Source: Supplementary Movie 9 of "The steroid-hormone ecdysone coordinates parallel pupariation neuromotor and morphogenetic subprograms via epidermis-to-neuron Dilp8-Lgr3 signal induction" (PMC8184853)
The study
The authors study pupariation, the innate behaviour by which a fly larva reshapes its body into a puparium, and test how hormone signals, muscle activity and cuticle changes are coordinated in it. Most of the work is in D. melanogaster, with larvae filmed in small 3D-printed chambers by a Raspberry Pi camera.

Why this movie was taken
It is a comparison with another species, Drosophila virilis (stock 15010-1051.118), thought to have shared its last common ancestor with D. melanogaster about 50 million years ago. The authors wanted to know whether glue spreading behaviour, a short stereotyped part of pupariation, is specific to D. melanogaster. No fluorescent marker is mentioned; the image looks like ordinary white-light video. There are three panels side by side under one species label. They probably show three different animals, but this is not stated. The brown object at lower left is not identified. The label reads "10x speed"; the arenas were typically filmed at 10 frames per second. There is no clock or scale bar.

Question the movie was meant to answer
What body movements do D. virilis make during pupariation, and do they include a behaviour comparable to glue spreading in D. melanogaster?

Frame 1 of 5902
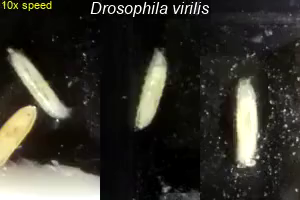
These are D. virilis larvae at or near pupariation, when a soft crawling body becomes a rigid case that will shelter the pupa. Segmental body-wall muscles, driven by motor circuits in the ventral nerve cord, pull on a still-pliable cuticle around pressurised hemolymph, so contraction can shorten and reshape the whole animal. The steroid ecdysone sets the timing: in D. melanogaster it also triggers glue secretion by the salivary glands, and the epidermis releases the relaxin-like peptide Dilp8, which acts on Lgr3-expressing neurons to permit glue spreading. There, ventral contraction expels the glue and peristaltic waves smear it along the underside before the cuticle hardens and tans. The movie asks whether D. virilis makes a comparable sequence of movements.

All three animals are still pale and fairly slender, so the cuticle has not visibly tanned and reshaping is probably incomplete. The middle and right animals taper to a translucent end, probably the anterior, still extended beyond the opaque trunk, where fat body likely scatters the light. The tan, smooth, blunt object beside the left larva resembles an older puparium, though it is unidentified. One still cannot show whether contractions have begun, and no glue can be recognised.

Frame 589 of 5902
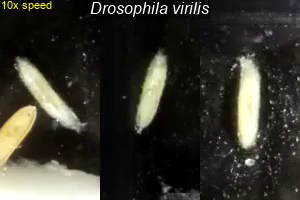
All three larvae are still working their body wall as a reversible hydraulic system: the anterior segments are pulled in and pushed out again, with no lasting shortening. In the left animal the translucent, probably anterior end is blunt at some moments and drawn out to a forked tip at others, and it finishes fully extended. Longitudinal muscles probably retract the head, while pressurised hemolymph and circumferential muscles extend it once they relax. The middle animal's tip also retracts and re-emerges, but its trunk stays in place.

The left larva creeps toward its extended end, supporting that end as the head. The right larva slips backward, then advances clear of a bright clump that stays behind, so it is not yet firmly glued down; whether the clump is glue is unknown. A pale larva also passes beside the left one.

The cuticle is therefore still pliable. These snapshots suggest early contractions mixed with residual crawling, and no ordered wave resembling glue spreading can be identified.

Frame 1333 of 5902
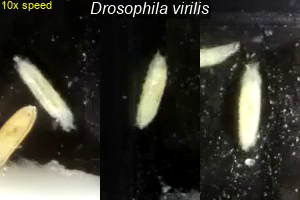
The larvae are still cycling between shortening and elongation, so the muscles are not yet fixing a new shape. The right animal shows it best: its presumed head end retracts to a blunt tip as the body shifts backward. The rear is then drawn forward while the body is short, and the front is pushed out again before shortening partly. Longitudinal contraction followed by hydrostatic re-extension would explain this, and the slipping shows weak anchorage. The left animal likewise retracts, extends and retracts again. The middle animal barely moves, but its lower tip withdraws and finishes blunt.

The forked tip exposed on the right animal may be paired spiracles. Because posterior spiracles are also paired, and both ends of the middle animal change shape, the head assignments remain tentative.

The cuticle remains pale and extensible. These movements fit pre-contractions before a behaviour like glue spreading, but no sustained wave or glue is visible. Another larva crawls close to the right animal, whose later shifts could include a response to contact.

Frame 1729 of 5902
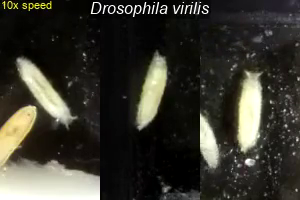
The left and right larvae are pulling in their front segments while a pair of prongs stays exposed, probably the anterior spiracles, the openings of the main tracheal trunks. The left larva first swings this end sideways, then straightens and keeps the fork visible while its body finishes somewhat shorter. The right larva also bends its front to one side and then the other, retracts, and ends shorter with the prongs splayed wide over a blunt front.

In D. melanogaster, retraction of the head segments and eversion of these spiracles accompany early pupariation, so the wider fork supports the head assignment. Whether the spiracles are now permanently everted is unclear. The middle larva changes only slightly at its tips.

The right larva's contraction continues after its neighbour leaves, making a response to contact less likely. The pale cuticle still bends, and neither glue nor an ordered peristaltic wave can be recognised, so preparatory contraction remains the best guess.

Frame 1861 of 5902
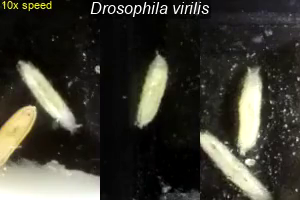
The larvae hold their front ends retracted for part of this interval, then partly let them out again, so the contraction is still reversible. The right animal keeps its blunt front and widely splayed prongs at first. Its front then lengthens slightly, the prongs draw closer together and the trunk bends a little. The wide splay was therefore a posture of retraction, not yet the fixed spiracle eversion of a puparium. Partial relaxation of longitudinal muscles, letting hemolymph pressure refill the front segments, would explain it.

The middle animal's upper tip shows small paired corners, then narrows to a fine point above a translucent cap, making this end the likelier head. The left larva shifts slightly toward its forked end without a lasting change in length.

The neighbour crawls in, still slender, and stops near the right animal's rear, so a contact response is again possible there. No sustained travelling wave, glue or tanning is visible, which still fits preparatory contraction rather than glue spreading.

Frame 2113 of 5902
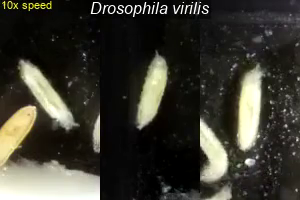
The three focal larvae now mostly stay in place and contract at their ends, whereas the neighbour is still fully mobile and shows what the locomotor state looks like. That neighbour shifts back and forth near the right animal's rear, then folds into a tight hook as it turns, probably by contracting the muscles of one flank. The focal larvae have probably left sustained crawling, though their cuticle is just as pale.

The right animal draws in its narrow rear tip and, over the same period, pushes its translucent front out, so the body slides headward by nearly a tenth of its length. Posterior contraction probably drives hemolymph into the relaxing front segments. The front then shortens again and swings sideways, as the neighbour bends away, while the rear stays rounded.

The left larva pulls its forked end in to a blunt tip and pushes it out again. The middle larva's lower tip withdraws and returns while its trunk holds still. Both changes are still reversible. No ordered wave or glue is visible, so the contraction involves the ends without a constriction that can be followed between them.

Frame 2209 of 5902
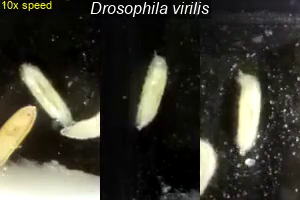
The right larva is bending its retracted front end from one flank to the other while letting its rear back out. Its prongs start tilted to one side, pass through the midline with the front blunt and squared, and end at the opposite corner. Longitudinal muscles on the two flanks probably contract alternately. The rear, rounded before, gradually narrows to a point again, so its retraction was also reversible. Posterior relaxation while the front stays short would let hemolymph refill those segments. The neighbour is moving away during the swing, so contact is unlikely to drive it.

The left larva holds its forked front extended until another mobile larva reaches and overlaps it. Its front then looks narrower, but whether it withdrew is hidden. The middle larva stays nearly still, its fine upper tip exposed.

The cuticle remains pale and pliable. Bending side to side differs from a wave travelling along the body, and no glue is visible, so this still looks preparatory.

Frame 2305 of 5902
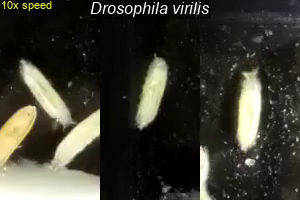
The left and right larvae are pushing their front segments back out, and this time the spiracle prongs spread while the front is extended. In the right larva, the front stays cocked to one flank at first, then straightens, and a longer translucent region emerges, capped by a wide fork. The rear meanwhile pulls away from the bright clump, so posterior contraction may be driving hemolymph forward as the anterior longitudinal muscles relax. This weakens my earlier claim that wide splay simply marks retraction; hemolymph pressure could also spread the prongs.

The left larva's fork comes clear as its visitor swings away, spreads widest soon after, then narrows slightly. Its rear tapers from a rounded end and stays drawn out. The visitor lowers its thinning tip to the pale material, still exploring freely, while the focal larva barely travels.

The middle larva scarcely changes. Both active animals remain pale and reversible in shape. The front and rear changes in the right larva may be linked, but no repeated travelling wave or glue is visible.

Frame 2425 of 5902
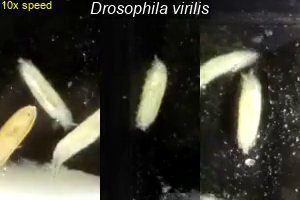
The middle larva, the stillest of the three, now pulls its head end in and holds it there. Its translucent front blunts to a broad shoulder with a fine tip, the body becomes about a twentieth shorter, and the trunk slides rearward by a similar amount while the lower tip turns blunter. Sustained contraction of anterior longitudinal muscles would do this; unlike the earlier cycles, the front has not been let out again by the end of the interval.

The right larva is relaxing its splayed posture at both ends, so the spread prongs are again a passing state, not fixed spiracle eversion. Its fork stays wide over a broad front for most of the interval, then the prongs draw together as the front tapers. Its rear, rounded in the meantime, is pushed out as a narrow tip toward the clump at about the same time. Front and rear change nearly together, with no visible delay along the trunk, which argues against a travelling wave. A mobile larva stretches across just ahead of the fork as it narrows, so a response to touch is possible.

The left larva holds its length and forked front while its visitor keeps probing the pale material. Neither tanning nor glue is visible.

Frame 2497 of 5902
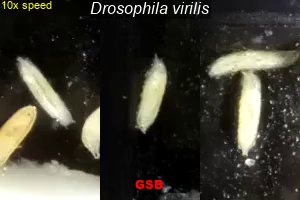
The authors' GSB label now appears, marking glue spreading behaviour in D. virilis. It sits below the middle larva but also at the centre of the whole image, so it could apply to that animal or to all three. The earlier cycles of contraction therefore came before the scored behaviour, which supports calling them preparatory.

The middle larva enters the labelled phase from a sustained posture, with its head end still drawn in and its trunk nearly motionless. In the last frames before the label, a shiny spot grows on one flank just behind the retracted front. In D. melanogaster, expelled glue is a clear, jelly-like fluid (PMC11059401), so the spot may be the first fluid, although a highlight on wet or newly folded cuticle would look the same. As the label appears, the blunt lower end draws out to a point below small shoulders and a clearer translucent cap shows beneath the fine upper tip. Trunk contraction probably pushes hemolymph into the end segments, though a picture refresh exaggerates the change.

The right larva's rear narrows again, but a crossing neighbour hides its fork. The left larva keeps its length while its visitor withdraws and curls away, behaving as a mobile larva.

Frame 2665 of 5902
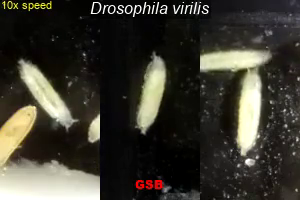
The middle larva, under the GSB label, switches from a held posture to waves of contraction in its trunk. A narrowing forms about a third of the way back from the head and moves rearward past the middle in about 50 frames, and the outline of the trunk fluctuates far more than in the quiet spell before the label. Segmental muscles contracting one after another, from head toward tail, would produce this peristalsis. In crawling larvae, head-to-tail waves accompany reverse locomotion (PMC4938655), but here the animal does not travel backward, so the wave probably kneads the underside against the substrate. That is what would spread glue.

The upper tip changes from a fine point to small paired corners above the translucent cap, and shiny points now line the flank beside the head segments. They could be expelled fluid or highlights on wet, lobed cuticle.

The left larva spreads its fork wide late in the interval as its rear draws in slightly, consistent with hemolymph pushed toward the head. Its former visitor withdraws, so touch is unlikely to be the cause. The right larva keeps its position while a neighbour slides across its front; its front end narrows against that neighbour, but contact and overlap obscure the cause. All three remain pale.

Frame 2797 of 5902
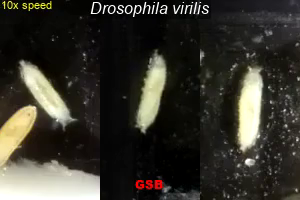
The middle larva is sending contraction waves from head to tail while its trunk stays in place. In this interval a waist forms about a third of the way back and travels to nearly three quarters of the body length in about 50 frames, and another starts behind the head as the interval closes. The repeated direction and the pause between waves fit peristalsis by successive body-wall segments. This is the movement expected of glue spreading: each wave would press and release the underside in turn.

The translucent cap at the head end lengthens, probably as trunk contraction squeezes hemolymph forward. Shiny beads now stand along the flank beside it, one cluster per lobe. They may be clear glue squeezed out from beneath, or bright reflections from folded cuticle.

The right larva draws its rear tip in, away from the clump, and its narrowed front becomes broad and rounded with the prongs splayed again. The neighbour has gone before the widest splay, so continued touch is not needed to maintain it. Posterior contraction pushing hemolymph forward would explain both changes. The left larva holds its length with its fork spread, while its visitor leaves. All three stay pale.

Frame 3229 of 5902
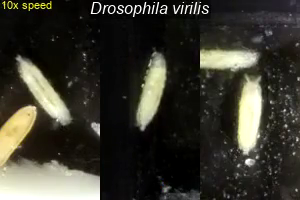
The scored glue spreading phase of the middle larva ends with a change of motor pattern. Two more narrowings pass from head toward tail, and then the trunk smooths. A single strong contraction follows that draws in the rear, shortens the body and pushes the fork out at the head end, and the GSB label disappears as this contraction peaks. Wave-like peristalsis has thus given way to slow contraction of the posterior body, probably driving hemolymph headward. The fork, probably the anterior spiracles, was also exposed at this end at the start of the movie, which supports calling it the head. It then withdraws under a rounded translucent cap and the rear is drawn out again, so no new shape is fixed. The shiny beads along the front flank remain.

The right larva swings its front across, draws in its rear, then pulls its front in with the prongs splayed and holds that posture, its trunk sliding rearward by about a twentieth of its length. This begins before a neighbour reappears, so touch is unlikely to start it. It resembles the held retraction of the middle larva before its label. The left larva's fork narrows and is lost as its front blunts.

In D. melanogaster, contractions also continue after glue spreading, before tanning. All three larvae remain pale.

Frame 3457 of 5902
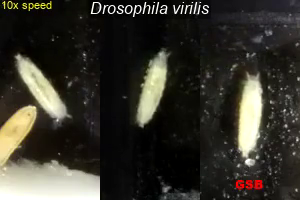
The right larva now enters glue spreading behaviour on the authors' scoring: the GSB label appears beneath it alone, after the middle larva's episode has ended. My earlier suggestion that the first label might cover all three animals now looks wrong; each animal probably runs the programme on its own clock, as expected if internal hormonal timing sets it. The right larva kept its front drawn in for several hundred frames before the label, as the middle larva did before its own. A held anterior retraction therefore looks like the opening step, probably setting posture and pressure for expelling glue. A neighbour comes close to the fork and leaves without changing that posture, so touch is an unlikely trigger. At onset the rear reaches toward the clump.

The left larva now does the same: its front draws back, the body shortens by about a tenth and shifts slightly rearward, and the fork shows only at one corner.

The middle larva, past its own episode, pushes a narrow translucent front and fork out again as its rear blunts, probably by posterior contraction driving hemolymph forward. Its cuticle therefore still yields after glue spreading. All three remain pale; the beads on the middle larva's flank persist.

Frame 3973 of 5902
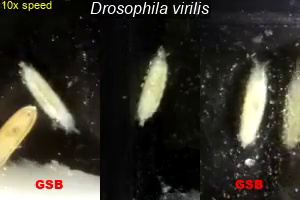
Two larvae are now in the scored glue spreading phase at once, the left having joined the right, while the middle one is past its own. The left larva starts with no neighbour near it, which again points to internal timing.

In both labelled animals the trunk begins to pass contraction waves. A narrowing can be followed from the front half toward the rear in about 60 frames in the right larva, and less clearly in the left. The predominant direction is head to tail, as in the middle larva, yet both animals creep headward by about 12% of a body length. In D. melanogaster, head-to-tail waves accompany reverse crawling (PMC4938655), so ordinary forward crawling is an unlikely cause. Re-extension of the withdrawn front and unequal grip along the underside could convert the waves into a forward slide over the substrate, which would smear any glue beneath. The right larva's rear pulls away from the clump mostly early on, then slows; the left advances mainly after its label appears. The right larva's prongs draw together, then spread again as its front lengthens.

The middle larva stays put but slowly draws in its rear and lets it out again as a small nub. All three remain pale, and no glue film is visible under the two labelled animals.

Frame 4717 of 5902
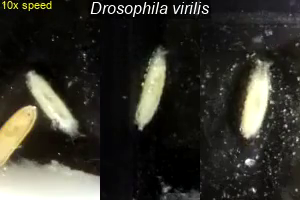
Both remaining larvae finish their scored glue spreading phase here, each with the same transition as the middle animal. The waves give way to one strong contraction that draws in the rear, shortens the body and spreads a wide fork in front, and the label goes soon after. The left label lasts about 610 frames and the right about 820, against about 660 for the middle animal, so the episodes are of similar length although they start at different times. The neighbour leaves the right larva before its label ends.

Headward creep continues in the left larva until its label ends, then stops in both, leaving each about 15% of a body length ahead of where it began the phase. The end of peristalsis would explain this, as would setting adhesion.

After the labels go, the rears re-extend and about 450 frames later draw in again with the forks spread, as if posterior contraction repeatedly pumps hemolymph headward. The shortening at each peak is elastic, since the first one reversed. The middle larva shows a similar slow contraction at its own time. A slow, repeating contraction has therefore replaced the waves. The cuticles remain pale.

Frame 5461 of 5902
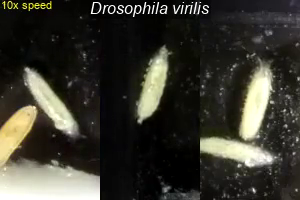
All three larvae continue a slow rhythm of posterior contraction, and their bodies still spring back, so the cuticle has not locked in a puparium shape. Each draws in its rear and lets it out again, with roughly 600 frames between successive contractions. The left and right animals lengthen first, showing that their shortening after glue spreading was temporary, and then contract again. The middle larva changes length by about a tenth while its forked front scarcely moves. Longitudinal muscle contraction followed by hydrostatic re-extension would explain these cycles; repeated pumping of this kind could shape the case before the cuticle hardens.

The trunk no longer passes the waves seen under the labels, and none of the three creeps as the labelled animals did. That fits stronger adhesion after spreading, but simply no longer making the waves would look similar. A mobile larva crosses the left animal's front without visibly displacing it. Another nears the right animal's rear late on; the main contraction there began before it arrived, but contact may contribute to the final withdrawal. All three remain pale, so tanning is not yet apparent.

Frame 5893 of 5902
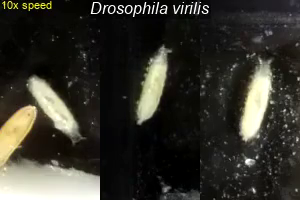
As the movie closes, the slow posterior contractions continue, and the body wall still deforms and springs back. The right larva re-extends its rear nub once its neighbour has gone, draws it in with no neighbour beside it, then lets it partly out, so contact is not needed for these withdrawals. The middle larva pushes its rear nub out, withdraws it and extends it again while its fork stays exposed.

The left larva pulls in its rear, spreads a wide fork and is still contracted when the movie stops. Earlier contractions of this rhythm were held about as long and then reversed, so its short length at the end is probably the peak of another cycle, although the last one cannot be seen to relax.

The movie ends before a fixed puparium or visible tanning. The authors score one bounded glue spreading episode per animal. Within it the trunk passes head-to-tail waves; before it the front is held withdrawn, and after it slow contractions take over. That order supports a programme shared with D. melanogaster. Expelled glue is not identified with certainty.

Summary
D. virilis larvae reshape themselves by pulling a soft cuticle around pressurised hemolymph with segmental muscles, probably timed by ecdysone as in D. melanogaster. Early on, the three focal larvae retract and re-extend their ends, bend and stop crawling, while neighbours still roam. Each then draws in its front and holds it, sliding slightly rearward (middle from about frame 2300, right 3080, left 3230). The authors' GSB label follows: middle about 2497–3155, right 3446–4266, left 3616–4226. Under the label the trunk passes waves that run predominantly from head to tail. The left and right larvae creep headward by about 15% of a body length; the middle one does not travel. Each episode closes with a strong posterior contraction that spreads the front fork, probably the anterior spiracles. Slow posterior contractions then repeat about every 360–600 frames to the end. These shape changes are mostly elastic; the left larva is contracted at frame 5893, probably within another cycle. None has tanned. Real durations are uncertain.

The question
Yes, as far as movement shows. D. virilis larvae make end retractions, side-to-side bends, a held front retraction, a bounded bout of trunk peristalsis, and slow posterior contractions afterwards. The bout coincides with the GSB labels. Head-to-tail narrowings are clearest in the middle larva (about 2600–2640, 2680–2730, 2780–2830 and 2900–2970), can be followed in the right (about 3750–3810), and are weaker in the left. Waves with headward creep resemble glue spreading: in the authors' companion movie of D. melanogaster controls, two of the three larvae measured move headward by over a third of a body length under the label. This supports conservation. Glue itself is not certain: shiny beads appear on the middle larva's front flank around label onset and persist, but they could be highlights on wet cuticle.

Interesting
1. The waves run mainly head to tail, the direction of reverse crawling, yet two larvae creep headward. Displacement and main direction are fairly sure; the cause is not. Re-extension of the front, or uneven grip on fresh glue, might bias the slide. Film from below with labelled glue, and compare larvae lacking glue.

2. At the same stated 10x speed, the D. virilis labels last about 610–820 frames, against about 156 in the companion D. melanogaster movie. If the frame rates match, the D. virilis bout is four to five times longer. Moderate confidence, because frame rate and temperature are not stated. Time both species in one arena.

3. Slow posterior contractions recur before and after the bout but pause ahead of it, and one coincides with its end in all three animals. The fork often spreads with them, so early spiracle spreading looks pressure-driven. Timing is fairly sure, mechanism tentative. Record muscle calcium with fork width, and silence posterior muscles.

